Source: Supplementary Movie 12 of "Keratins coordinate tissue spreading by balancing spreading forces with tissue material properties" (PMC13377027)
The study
The authors film zebrafish embryos during epiboly, when the enveloping cell layer (EVL), a thin surface epithelium, spreads over the large yolk cell. They interfere with keratin intermediate filaments and test what these do in the spreading tissue.

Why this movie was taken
It compares a cell-cell junction protein in embryos with and without keratin knockdown. Green is E-cadherin tagged with YFP (the cdh1-mlanYFP line), a component of adherens junctions. Left: embryo injected with a control morpholino. Right: embryo injected at the one-cell stage with morpholinos against keratin 4 and keratin 8 (label "K4 K8 one cellMO"). In the figure using this line, doses were 1 ng of each keratin morpholino; control dose elsewhere is 2 ng. The printed clock runs from 04:00:00 to 12:30:00, apparently hours post fertilization, over 37 frames (roughly 14 min apart, if evenly spaced). Each panel has a scale bar; its length is not given in the text available for this movie.

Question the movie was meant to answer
How do the level and distribution of E-cadherin in the EVL compare over time between control and keratin-knockdown embryos?

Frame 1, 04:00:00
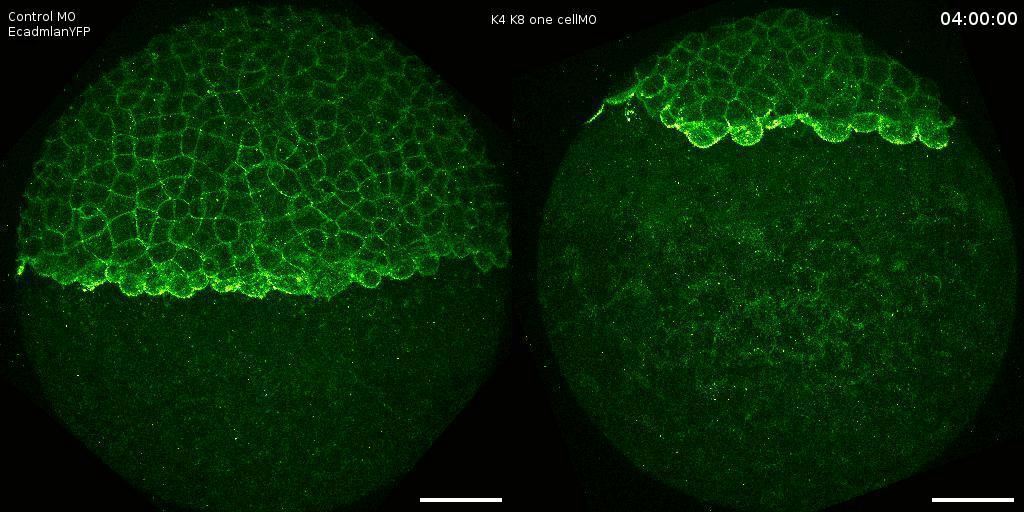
The enveloping layer (EVL) is a one-cell-thick epithelium that caps the blastoderm, enclosing the deep cells and attached at its margin to the yolk cell. During epiboly it spreads toward the vegetal pole; other work shows that an actomyosin band in the yolk syncytial layer pulls the margin while EVL cells flatten and stretch. E-cadherin couples neighbouring cells through adherens junctions, passing that pull across the sheet. Keratins 4 and 8 form intermediate filaments expected to help the tissue bear load, so the knockdown asks whether losing them changes how much E-cadherin the junctions hold, and where.

At this early stage both epithelia are already joined into continuous sheets, with E-cadherin-YFP outlining polygonal cells. Some smaller, rounder outlines may be deep cells showing through. Marginal cells carry the strongest signal and bulge over the bare yolk in rounded lobes, suggesting that the edge is not yet pulled taut; their curved sides, seen edge-on, may add to the brightness. The control margin lies near the yolk equator, whereas the knockdown sheet covers only a small animal cap with larger marginal lobes. This could be an early spreading delay, but tilt or staging could contribute. Junctional E-cadherin is not obviously lost in the knockdown.

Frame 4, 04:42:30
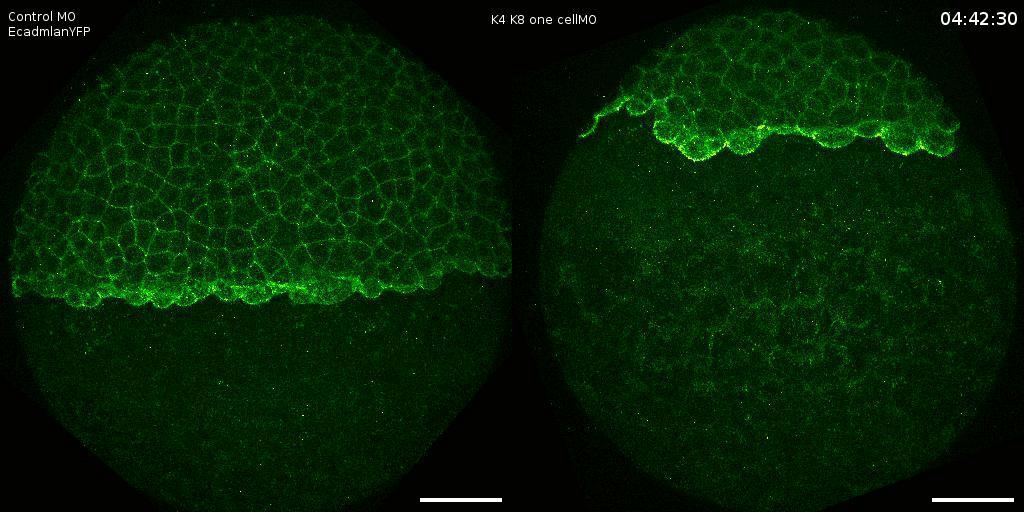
Both sheets hold together but advance only slightly. The control margin shifts a short way vegetally, no further than the yolk surface beneath it, so this looks like the embryo turning rather than the sheet spreading. The knockdown's marginal lobes creep a similar distance over a nearly still yolk and still cap a much smaller area. By the clock this is the sphere-to-dome period, when, in other work, the EVL expands actively and drives the deep cells beneath it to intercalate (PMC5364273); that process is not resolved here, and the control margin already sits lower than those stages would predict, through tilt or staging.

In the control, marginal cells become shallower, merging into a more even, E-cadherin-rich band, with signal gathered along their animal-side contacts. This probably reflects cells flattening or tilting at the edge, though overlapping contacts could also brighten it. The knockdown margin stays uneven, with broad bulging cells separated by smoother, concave stretches, suggesting less uniform pull or attachment.

E-cadherin-YFP outlines weaken by roughly a quarter to a third across interior junctions in both embryos, so this is not a keratin-specific loss; the yolk background dims too, so bleaching probably contributes.

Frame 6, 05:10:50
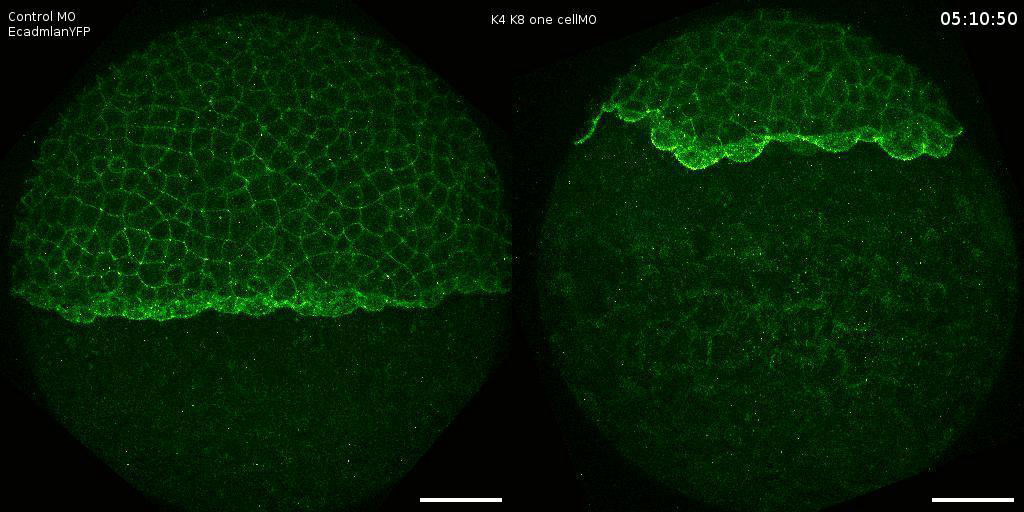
The control margin now straightens, as expected if pull from the yolk side is being shared more evenly between neighbouring marginal cells; in other zebrafish embryos the ragged EVL edge also smooths during early epiboly (PMC13139408). Its scallops flatten and the notches between them become shallower while the edge moves a short way vegetally, most of it shared with the yolk surface. E-cadherin-YFP is now spread as speckle across the marginal band, so the animal-side line noted earlier was not a lasting enrichment and probably reflected cell tilt or overlap. Behind the margin, cells remain polygonal with continuous junctions and no clear stretching toward the edge, so any added tension has not yet visibly reshaped them.

The knockdown margin moves about half as far but over a steadier yolk, so relative to the yolk surface the two sheets advance by similar small amounts. Its edge stays uneven: lobes broaden, with neighbouring bulges blending together, while the stretch between them draws into a thin, E-cadherin-rich line. That contrast suggests locally uneven tension or attachment, although an edge-on view could brighten the line. Interior junctions look fainter but remain connected, so the sheet keeps its cohesion.

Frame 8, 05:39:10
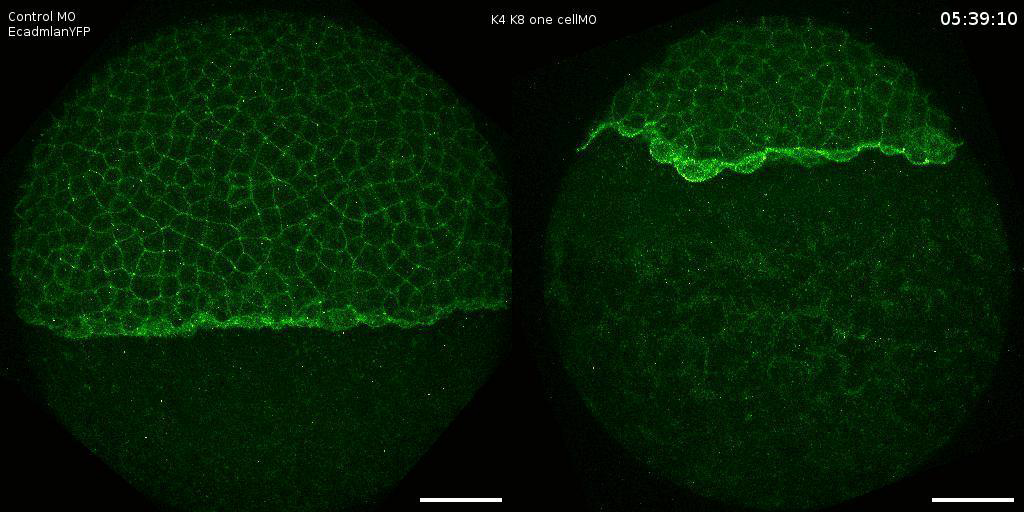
Both margins keep moving vegetally, and the knockdown edge now starts to smooth as well. The control margin reaches just beyond the yolk equator, roughly where 50% epiboly is expected at this age, though most of this step is shared with the yolk surface and so probably reflects the embryo turning. Its E-cadherin-rich marginal band narrows to a thinner strip with only shallow scallops, probably because the bulging marginal cells are flattening against the yolk under a more evenly shared pull. Interior cells stay polygonal, with little stretching toward the edge.

The knockdown margin moves almost as far, also partly with its yolk, so it remains well short of the control's position without yet losing further ground. Several lobes flatten into a longer, thin E-cadherin-rich line, although one bulging group persists. This suggests that margin smoothing is delayed and uneven rather than blocked, qualifying the earlier contrast between the two edges.

Junctional E-cadherin shows no clear further loss in either sheet. The knockdown edge looks brighter than the control's, but its steep, edge-on view could exaggerate this.

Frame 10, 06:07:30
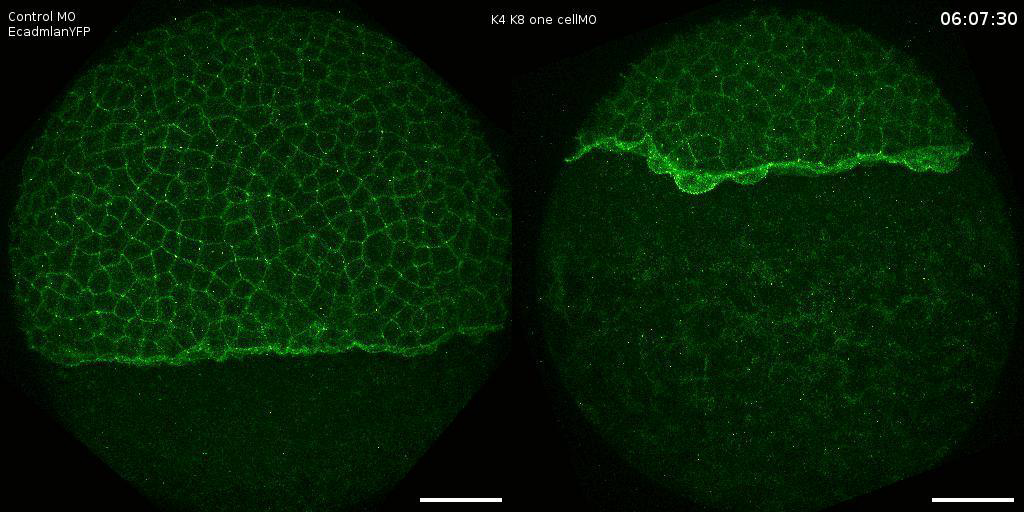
The control sheet now begins to pull ahead, though by less than first appears. Its margin travels more than twice as far as the knockdown's, moving beyond the yolk equator as a nearly straight front, but over half of that shift is shared with the yolk surface, as if the embryo were turning. Relative to the yolk, the control gains only modestly more than the knockdown. Its E-cadherin-rich band thins to about half its width, consistent with marginal cells flattening further against the yolk under a shared pull; in other work the contractile actomyosin ring in the yolk syncytial layer assembles at about this age (PMC8034978). Behind it, EVL cells still show no clear stretching toward the edge. The smaller, rounded outlines among them are probably deep cells, which also carry E-cadherin, so the interior network likely mixes both layers.

In the knockdown, small lobes keep merging into a longer smooth band, but two bulging groups persist. Foreshortening on its more curved animal region slightly hides its advance, so the size of any lag is still uncertain.

Interior junctions remain connected in both sheets with no clear change in E-cadherin, so the difference in spread does not come with visible loss of adhesion.

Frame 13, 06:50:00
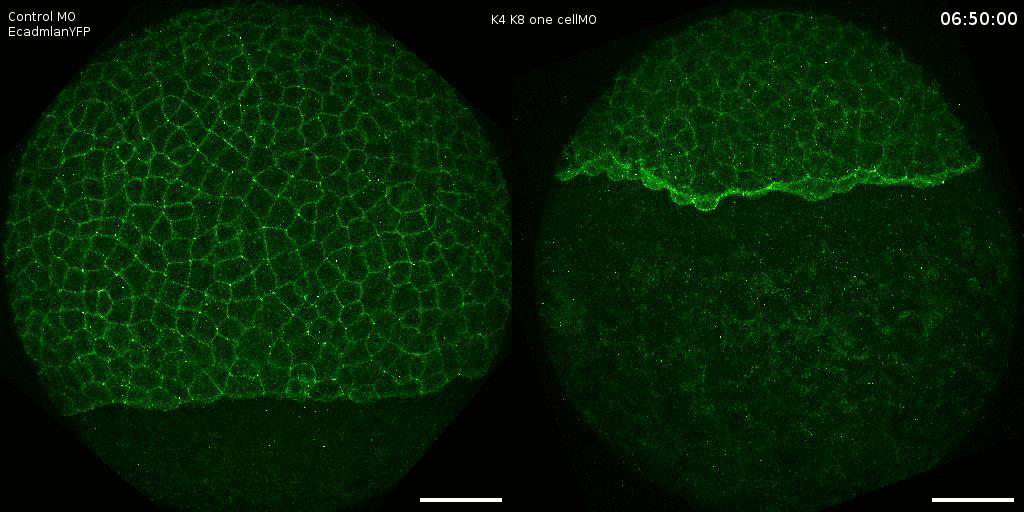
The control sheet advances faster toward the vegetal pole, and its marginal cells now lie largely flat on the yolk. The bright E-cadherin band thins until separate marginal cells can be seen face-on, with outlines about as bright as interior junctions. This suggests that much of the earlier marginal brightness came from steep or overlapping membranes rather than extra junctional E-cadherin. Behind the edge, cell outlines become crisper and enclose about a quarter more area, as expected for EVL cells flattening and expanding, though the cells show no consistent stretching toward the edge.

The knockdown margin travels less than half as far on view, and roughly half to two thirds as far once yolk movement under both sheets is allowed for, and its bright, folded edge persists. Its largest lobe rounds up and is then replaced within one frame interval by two smaller rounded ones with a bright boundary between them, probably because a marginal cell divided, though a hidden neighbour could have emerged. A nearby lobe flattens, so smoothing continues locally.

Interior E-cadherin now looks fainter and more diffuse than in the control, mainly because control junctions strengthen while the knockdown's stay nearly level. Keratin loss may prevent that strengthening, but flattening toward the viewer, deep-cell outlines and surface curvature could also produce the gap.

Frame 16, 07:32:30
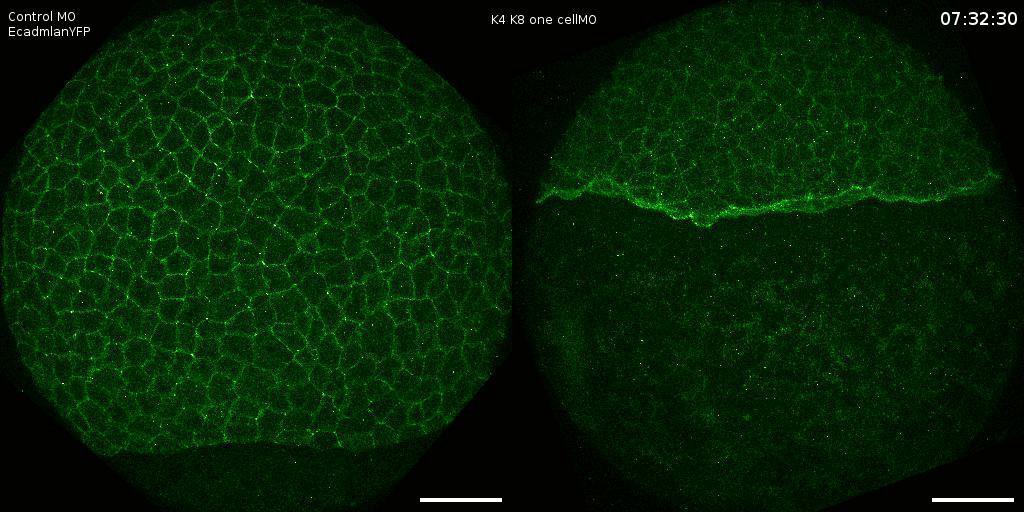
The control EVL keeps its steady vegetal advance, and its cell outlines enlarge further, as expected for an epithelium that covers more yolk by spreading its cells. The keratin-knockdown sheet covers about two fifths of the control's distance and remains short of the yolk equator. The lag has therefore outlasted the irregular margin, so smoothing the edge is not enough to restore normal speed.

In the knockdown, of the two rounded marginal cells noted earlier, one flattens into its neighbours and the other shrinks to a small point. The once-thin stretch beside them opens into a narrow double-edged strip, probably because steep or folded marginal cells are being drawn into view. Pull is thus reaching the edge, but the marginal cells remain less flattened than the control's. Weaker pull or a stiffer, less extensible sheet would both fit.

The control margin has lost nearly all its bright rim, while E-cadherin still marks crisp, often punctate interior junctions. Knockdown junctions stay connected but fainter and more diffuse, and the gap from the control holds rather than widens. Reduced junctional E-cadherin remains possible, though curvature and embryo-to-embryo brightness are not excluded.

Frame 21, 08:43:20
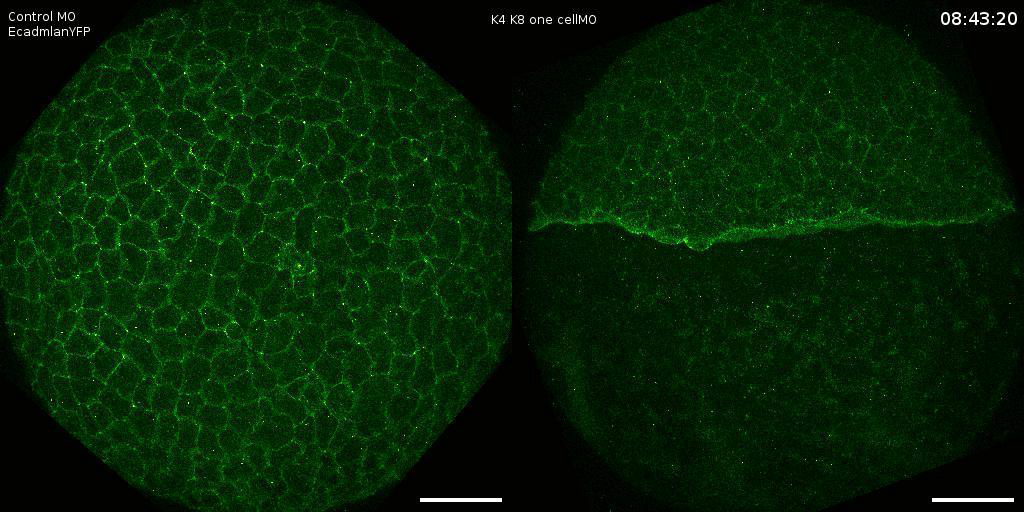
The control EVL spreads until its margin passes out of view toward the vegetal pole, leaving an unbroken epithelium over the visible face. Complete yolk closure cannot be judged from this side. The knockdown margin moves at roughly a third of the control's speed while both could be tracked, and only now nears the yolk equator. More than half of that movement is shared with the yolk surface beneath it, as if the embryo were turning or its yolk flowing, so the sheet is gaining very little new yolk and is close to stalling.

The knockdown's folded rim dims and becomes smoother, probably as marginal cells flatten and turn face-on, so its fading need not mean E-cadherin loss. The small marginal point persists and widens, showing that this bulge was not absorbed.

Control junctions remain crisp and punctate; interior knockdown junctions fade further but still link cells, supporting weaker junctional E-cadherin, with bleaching, depth and curvature unresolved. Late on, a small E-cadherin-rich cluster appears among control cells, possibly a constricting or extruding cell, though one frame cannot establish that.

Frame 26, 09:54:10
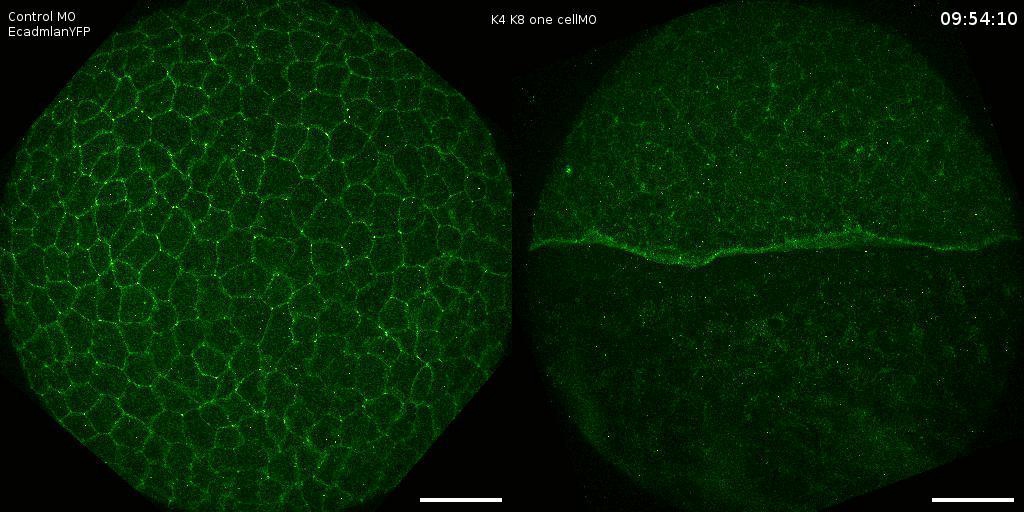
The keratin-knockdown sheet slows further. Its margin sits around the yolk equator at an age when normal epiboly is nearly complete, and about two thirds of its small vegetal shift is shared with the yolk surface, so the epithelium covers little new yolk. Its marginal strip narrows and dims, while the small point broadens into a shallow bulge. The edge is thus still being reshaped, probably by uneven pull or attachment, even as net spreading fades. Because this margin now roughly faces the viewer, curvature explains less of the faint, broken junctions just behind it. Reduced interior junctional E-cadherin becomes more plausible, although the rim fades as well, and bleaching, underlying deep cells or a general decline of this embryo still matter.

The control epithelium stays continuous, with crisp junctions and puncta at many cell corners. Its outlines look larger and less crowded, about a fifth larger in area than at the previous note, perhaps because EVL cells flatten, fewer deep cells show through, or the tissue shifts. The E-cadherin-rich cluster is gone one frame later without leaving a gap, so extrusion is not established.

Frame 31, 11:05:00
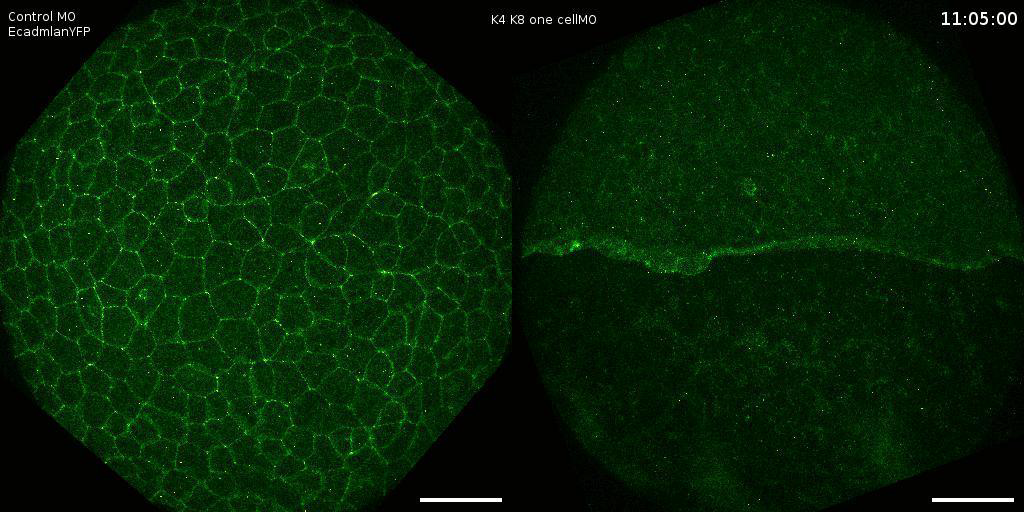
The keratin-knockdown sheet still holds together at its edge but has stopped spreading over most of its width. Its margin gains a little on one flank and almost nothing along the middle, where it even slips back slightly in the last frames, staying near the yolk equator when normal epiboly should be over. The shallow bulge swells into a broad, double-edged lobe instead of flattening. Pull or attachment probably remains uneven there, though marginal cells turning face-on could also widen it. A first bright clump appears on the flank opposite the advancing one, perhaps the start of local damage.

Behind the margin, E-cadherin outlines dissolve into diffuse speckle, while the control keeps crisp, punctate junctions. The knockdown's rim dims too, although it remains easy to see. If both embryos were imaged alike, bleaching alone is an unlikely cause. Loss of junctional E-cadherin fits, but a focal shift or declining embryo health could contribute. A small E-cadherin-rich cluster appears in the interior of this sheet late on, perhaps a rounding cell.

The control epithelium stays continuous as its cells shift, with smaller rounded outlines overlapping the polygons, probably deep cells. A bright multicellular corner persists through the last three frames, possibly marking a local rearrangement.

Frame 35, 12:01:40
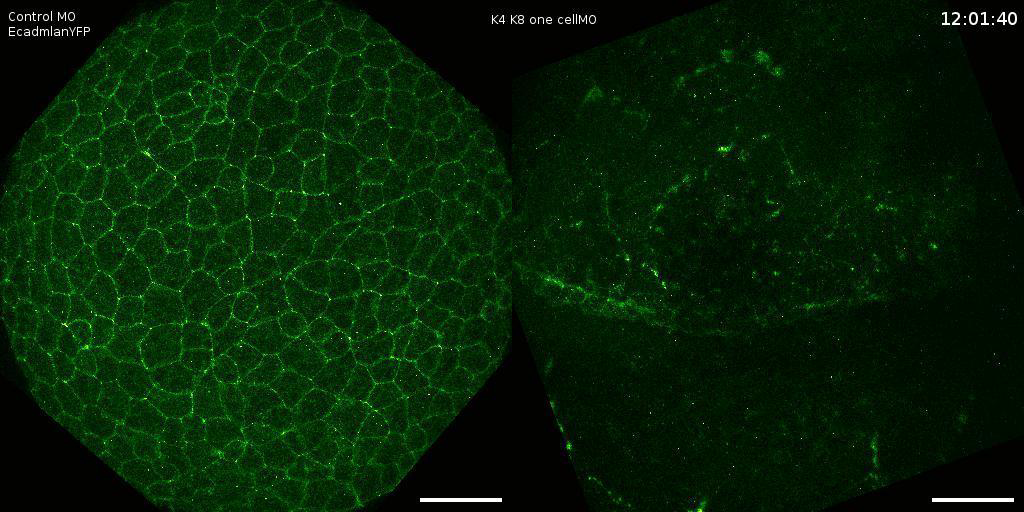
The keratin-knockdown epithelium now tears open, probably because the embryo is dying or rupturing. Damage appears in two places. First the margin gives way: bright E-cadherin-YFP clumps gather along it, and by 11:19 a second thin line has drawn away from the rim on its animal side, as if tissue were recoiling from its own edge. Then, by 11:33, a separate small gap opens inside the sheet, close to where the E-cadherin-rich cluster had sat; it widens by 11:47, edged with bright fragments, while the broad lobe shrinks to a small tip and the yolk surface lurches vegetally. By 12:01 the rim has become a diffuse, vegetally bowed arc and fragments ring a large dim hole. So abrupt a shift, after hours of near-standstill, looks like collapse rather than resumed epiboly.

A weakened sheet failing under tension would fit, as would yolk leakage or general toxicity. Another keratin 4 and 8 morphant in this study's keratin-reporter movie also tore open through holes inside the sheet, while its control stayed whole. The clumps may be crumpled membrane or autofluorescent debris rather than reinforced junctions. Bright streaks on the yolk side sharpen from glows already present, so they may be structures coming into focus rather than fresh damage.

Declining health now explains much of the dissolving outlines seen at 11:05, so late signal is poor evidence for a specific keratin effect on E-cadherin. The control EVL keeps continuous, punctate junctions, showing only local shifts in cell outlines.

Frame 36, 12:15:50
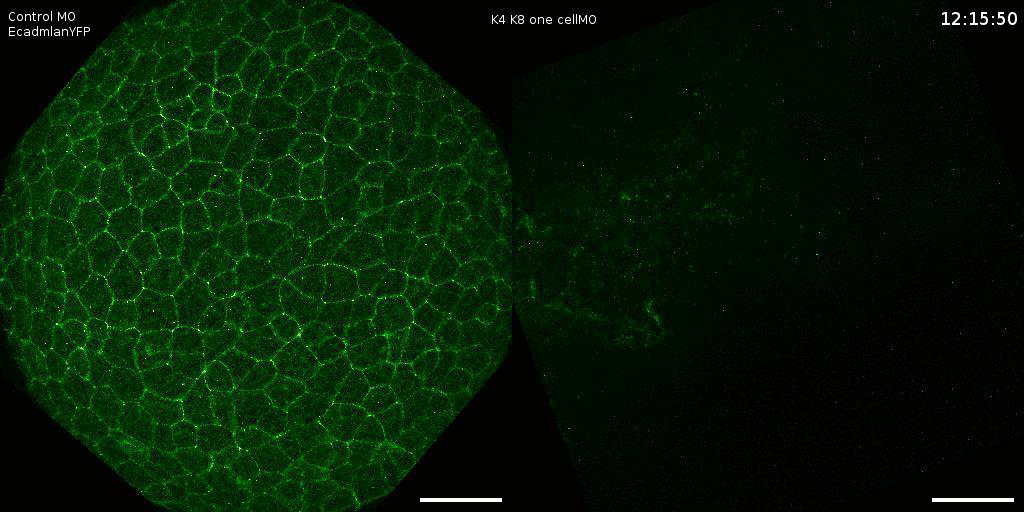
The keratin-knockdown embryo now collapses almost completely within one frame interval, most likely because the yolk cell has ruptured. The rim and nearly all the scattered fragments disappear, leaving only faint clumps and a short crumpled strand toward one flank. The yolk's diffuse background darkens too, most strongly on the opposite side. Losing E-cadherin from junctions would not remove yolk signal, so the embryo itself has probably burst, deflated or dropped out of the imaged volume. That supports the collapse proposed at 12:01:40.

Whether keratin loss caused the failure is open. A weakened sheet left short of closure around a tense yolk could give way. Collapse is not unique to this embryo: the morphant in the keratin-reporter movie also vanished after tearing, about three hours later and after its sheet had covered most of the visible yolk, while its control survived. That makes a chance handling injury less likely, but morpholino toxicity would look the same. The near-absent signal therefore cannot be read as E-cadherin downregulation; the useful comparison ends before the breakdown.

The control EVL remains a continuous epithelium with punctate junctions and only small shifts in cell outlines, so its imaging conditions still support an intact sheet.

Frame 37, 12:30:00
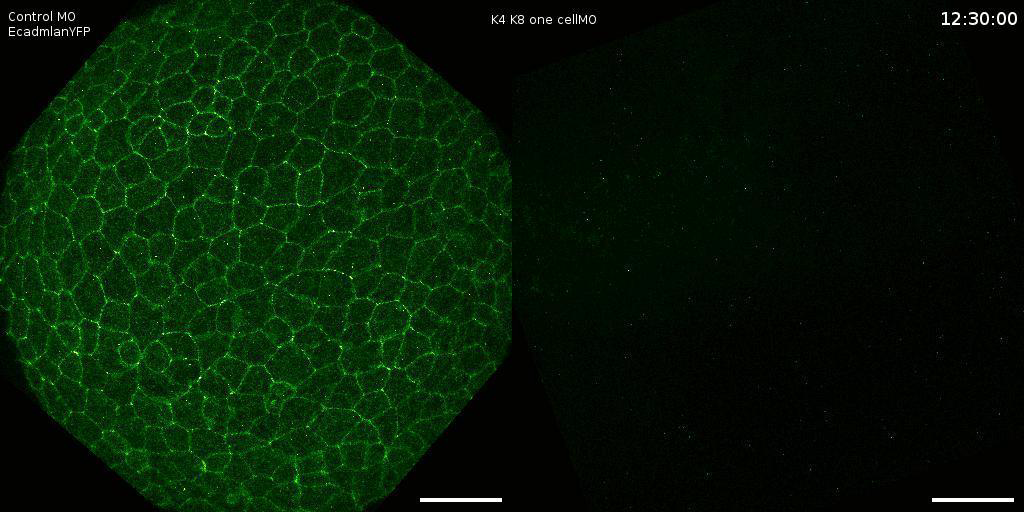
The keratin-knockdown embryo now leaves no recognisable tissue in view. The last crumpled strand and clumps disappear within one frame interval, and only a faint haze remains on the former animal side. Continued disintegration, or the remains sinking out of the imaged volume, would both fit. Regulated removal of E-cadherin from junctions would not also erase the clumps and yolk background, so this blank panel says nothing about E-cadherin levels.

The control EVL stays continuous, with E-cadherin still punctate along junctions. Small round outlines, including an adjacent pair, become clearer within the polygonal network, probably deep cells moving beneath the EVL or a slight focal change.

Overall, the usable comparison shows slow spreading that nearly halts at the yolk equator after knockdown, with interior E-cadherin outlines that never strengthen as the control's do and then fade into the background, while the rim dims alongside them. This fits keratins supporting both spreading and junctions, but one embryo that later collapsed cannot separate a direct effect from delay, viewing geometry or failing health.

